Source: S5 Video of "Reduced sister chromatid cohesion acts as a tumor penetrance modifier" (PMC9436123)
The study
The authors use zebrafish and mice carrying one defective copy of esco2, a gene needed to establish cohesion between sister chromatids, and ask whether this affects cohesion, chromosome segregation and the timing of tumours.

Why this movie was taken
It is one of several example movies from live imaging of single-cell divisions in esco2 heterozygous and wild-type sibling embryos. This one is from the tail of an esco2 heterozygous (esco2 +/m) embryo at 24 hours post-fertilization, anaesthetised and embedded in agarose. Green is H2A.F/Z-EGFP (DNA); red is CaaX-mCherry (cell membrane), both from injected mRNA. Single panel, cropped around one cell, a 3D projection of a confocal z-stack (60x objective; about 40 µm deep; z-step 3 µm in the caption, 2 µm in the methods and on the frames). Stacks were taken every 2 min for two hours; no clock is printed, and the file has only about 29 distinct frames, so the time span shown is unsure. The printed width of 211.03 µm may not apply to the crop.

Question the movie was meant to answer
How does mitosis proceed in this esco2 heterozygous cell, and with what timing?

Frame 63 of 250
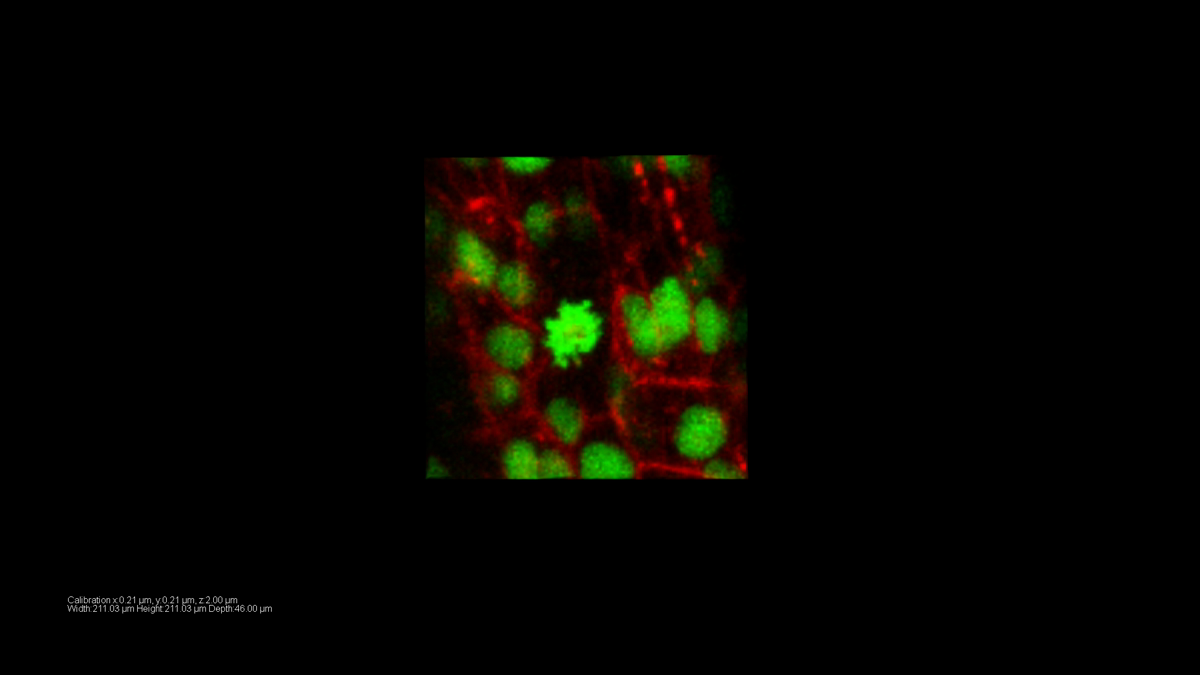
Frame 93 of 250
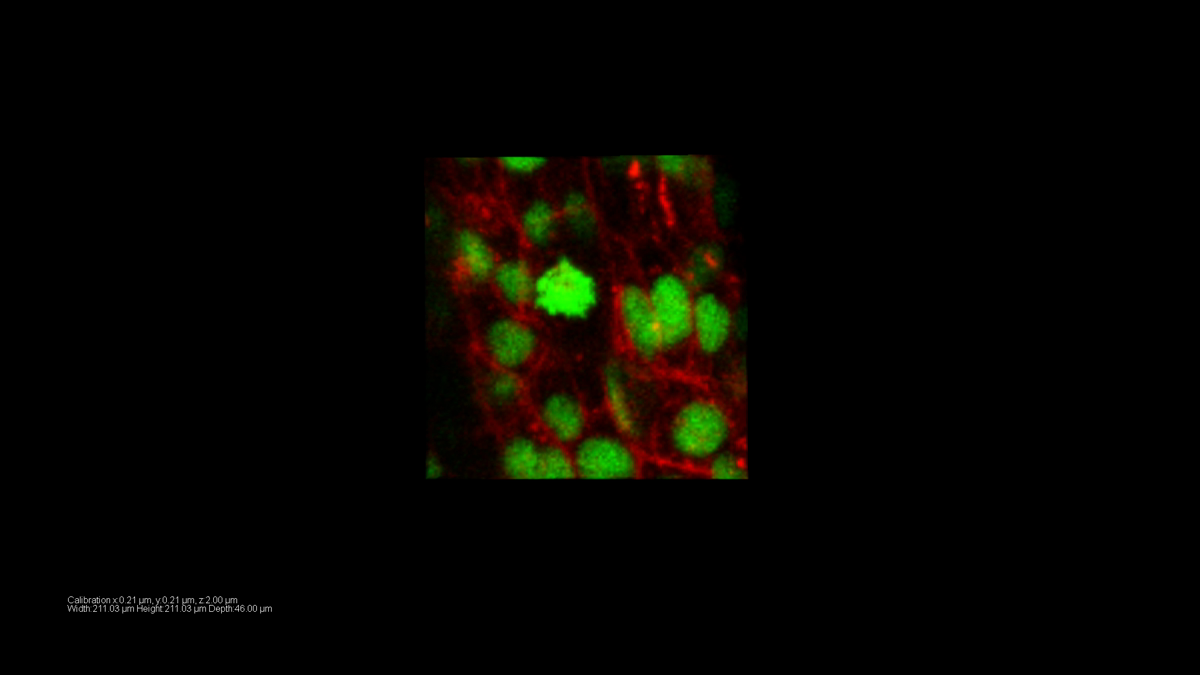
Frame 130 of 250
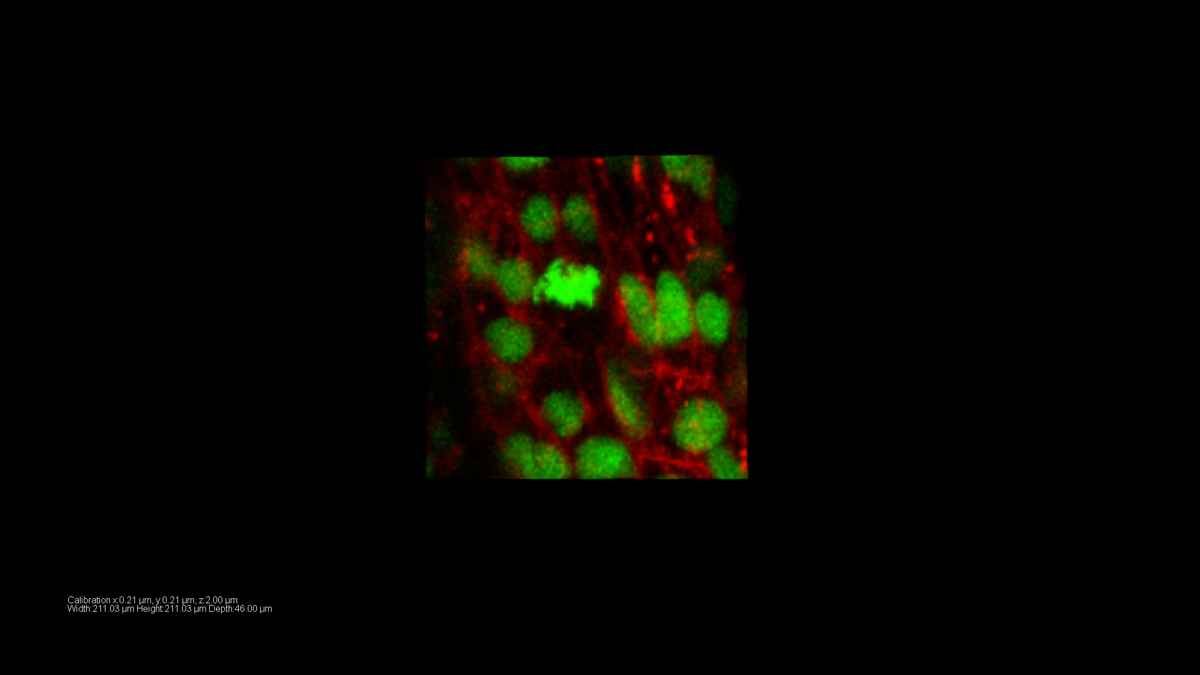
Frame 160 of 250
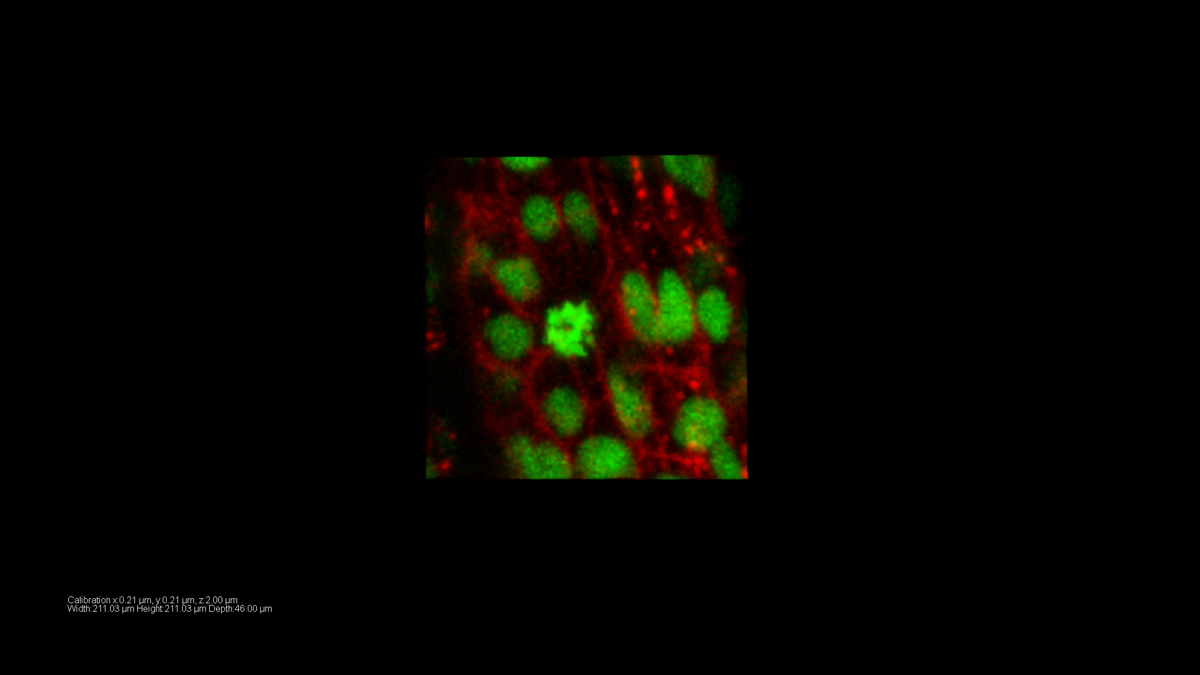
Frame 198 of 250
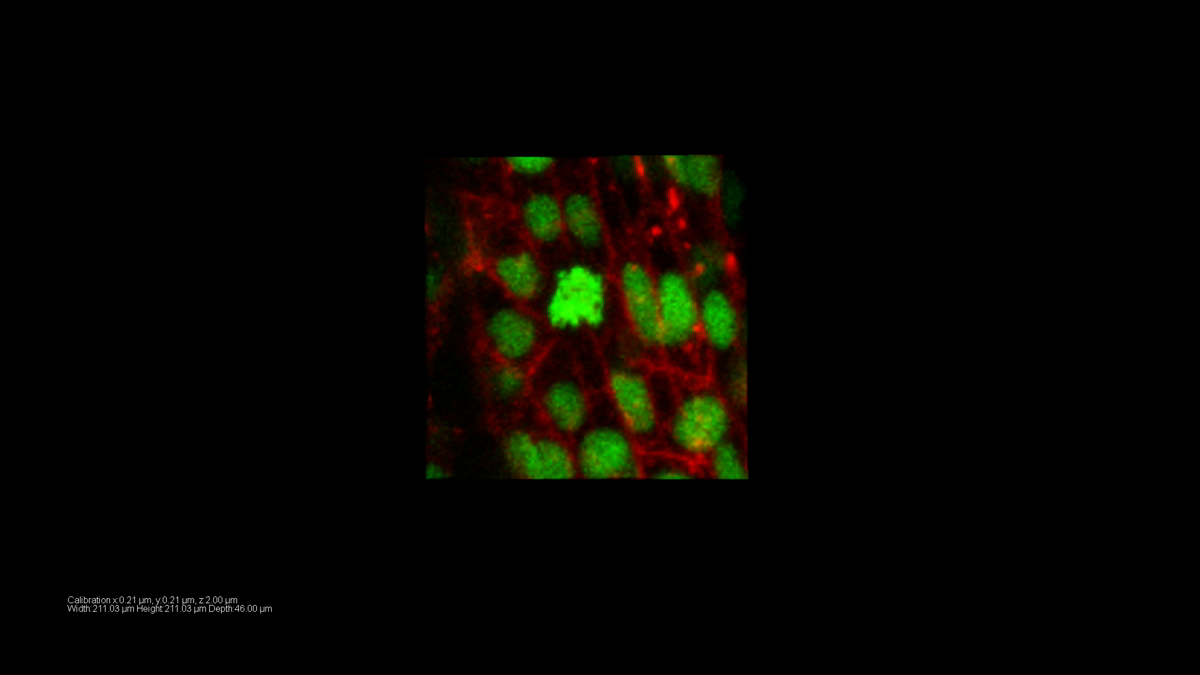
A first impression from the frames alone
A stray chromosome body appears on the trailing side just before each large move the other way. Seen: a small separate body lies on this side at frame 78, and the group begins moving the opposite way at 85. An arm at 184 becomes a nearly detached body on the same side at 191, and the group jumps away from it by 198. A third projecting cluster, at 113, appears while the group is already displaced and precedes no such jump. Inference: an unaligned chromosome, or its loss from the plate, may unbalance forces on the spindle. Alternatively, a spindle already being pulled leaves a weakly attached chromosome behind. Two cases and one exception cannot establish order or cause, but stray position and spindle travel could share a mechanism.

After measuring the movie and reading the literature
Stray chromosomes do not reliably predict chromosome-mass jumps
In one fish cell stuck in division the whole chromosome mass wanders back and forth; a stray piece sits below it before both of its upward moves, but similar pieces also appear about half the time without such a move, so no link is shown.

What cannot be tested comes first: lead or lag within 2 min, spindle forces and cause. There are no labelled poles, no faster imaging and no delayed wild-type cell. The tests that could be run went against a predictive link, though with one cell and 23 intervals a weak one would be missed.

The cell never divides in this clip. Its condensed chromosomes stay together as a rough mass that travels about one mass-diameter up, returns, goes up again and returns, while the surroundings drift by less than a pixel per stack. The file contains only 27 distinct stacks.

Both stray bodies are genuine signal. At stack 8 (frame 78) a dim spot lies below the mass across a clear gap and is gone at the next stack. At stacks 19-20 (frames 184, 191) an arm becomes a knob still joined by a neck, gone at stack 21. Upward moves follow: y 331 to 291 over stacks 8-10 and 331 to 283 over stacks 20-22. So 2 of 2 upward moves fit the first reader's description.

The reverse count does not. Low-side projections of at least 60 px occur at 12 of 23 stacks, and 2 of these 12 precede an upward step; chance alone would place both onsets on such stacks with probability 0.26. Projection asymmetry does not predict the next move (Spearman -0.15, p=0.51), nor over 11 segmentation settings.

Both bodies appear while the mass is nearly still, and at stack 8 after a move toward the body's side, so 'left behind' does not fit these cases simply. In wild-type S1 a body does trail a mass that has just jumped. None of the five other movies shows a body clearly preceding a jump.

The best reading is a prolonged mitosis in which the mass wanders and some chromosomes are often off the plate. Changing outline and ring views suggest turning, but this does not explain the displacement in general: step size is unrelated to area change (Spearman 0.09, p=0.68). Spindle motion is inferred.

This is close to known biology. The same laboratory described scattered chromosomes and rotation of the whole chromatin in homozygous esco2 embryos, and normal frog epithelial spindles oscillate. The source paper reports the arrest but, in the passages and Figs 3-5 checked, no wandering or stray bodies for this cell. What is left is one heterozygous cell with a wandering chromosome mass.

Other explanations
1. A stray chromosome unbalances forces and triggers the move (about 7%). For: 2 of 2 upward moves; the body is present while the mass is still nearly stationary (stacks 7-8, 19-20). Against: 10 of 12 projection stacks are not followed by an upward move; null correlations; no robust mirror-image body before the downward moves. The deciding test (10-20 s imaging, labelled poles, ablation) cannot be run here.
2. The moving mass leaves weakly attached chromosomes behind (about 10% for the two cited cases). For: S1 stack 12. Against: before stack 8 the move was downward (317.6 to 330.8), so the body was on the leading side; before stacks 19-20 the mass had stayed at y 326-331 since stack 16. Onset within the 2-min gap cannot be excluded.
3. Projection of a turning plate or an arm changing z (about 30% as contributor; overlaps the best explanation). For: area swings and ring views. Against: clear gap at stack 8; area change does not follow displacement.
4. A body in another cell layer (about 5%). For: depth is lost and the stack 8 spot is dim. Against: it lasts one stack, lies in the dark cytoplasm, and leaves nothing behind.
5. Stage drift or repeated frames: excluded as the source of the jumps.

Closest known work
Nearest: PMC4527282 (opened, passages), same lab and live method, homozygous esco2 mutants. Same: prolonged mitosis, scattered chromosomes, entire chromatin rotating within the cell. Differs: homozygous and more severe; passages read give no directional link between a stray body and displacement. Left as new: only that one heterozygous cell shows large back-and-forth displacement of the mass; the stray-body link is not established.
PMC5839792 (opened, passages): Xenopus embryonic epithelium; spindles rotate and then oscillate to and from the cortex, citing Larson and Bement 2017. Same: large spindle travel in normal embryonic cells. Differs: no stray chromosomes or cohesion defect.
PMC3492190 (title and opening only): cohesion fatigue in mitotic arrest; a possible source of stray chromatids.
Lead from memory, not retrieved: chromosome misalignment disturbing spindle position in human cells.

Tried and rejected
The first crop missed the cell. The five pre-move stacks were chosen after seeing the data; an all-positive sign pattern disappeared when thresholds changed. The idea that displacement generally goes with a change of presented shape was tested and not supported. Automatic tracks of S1 and the first S2 track merge neighbours or depend on threshold, so travel is not compared between genotypes. Detached objects called at stacks 22 and 26 lie by neighbouring nuclei and were not counted. Micrometre values were not used because the crop calibration is uncertain.

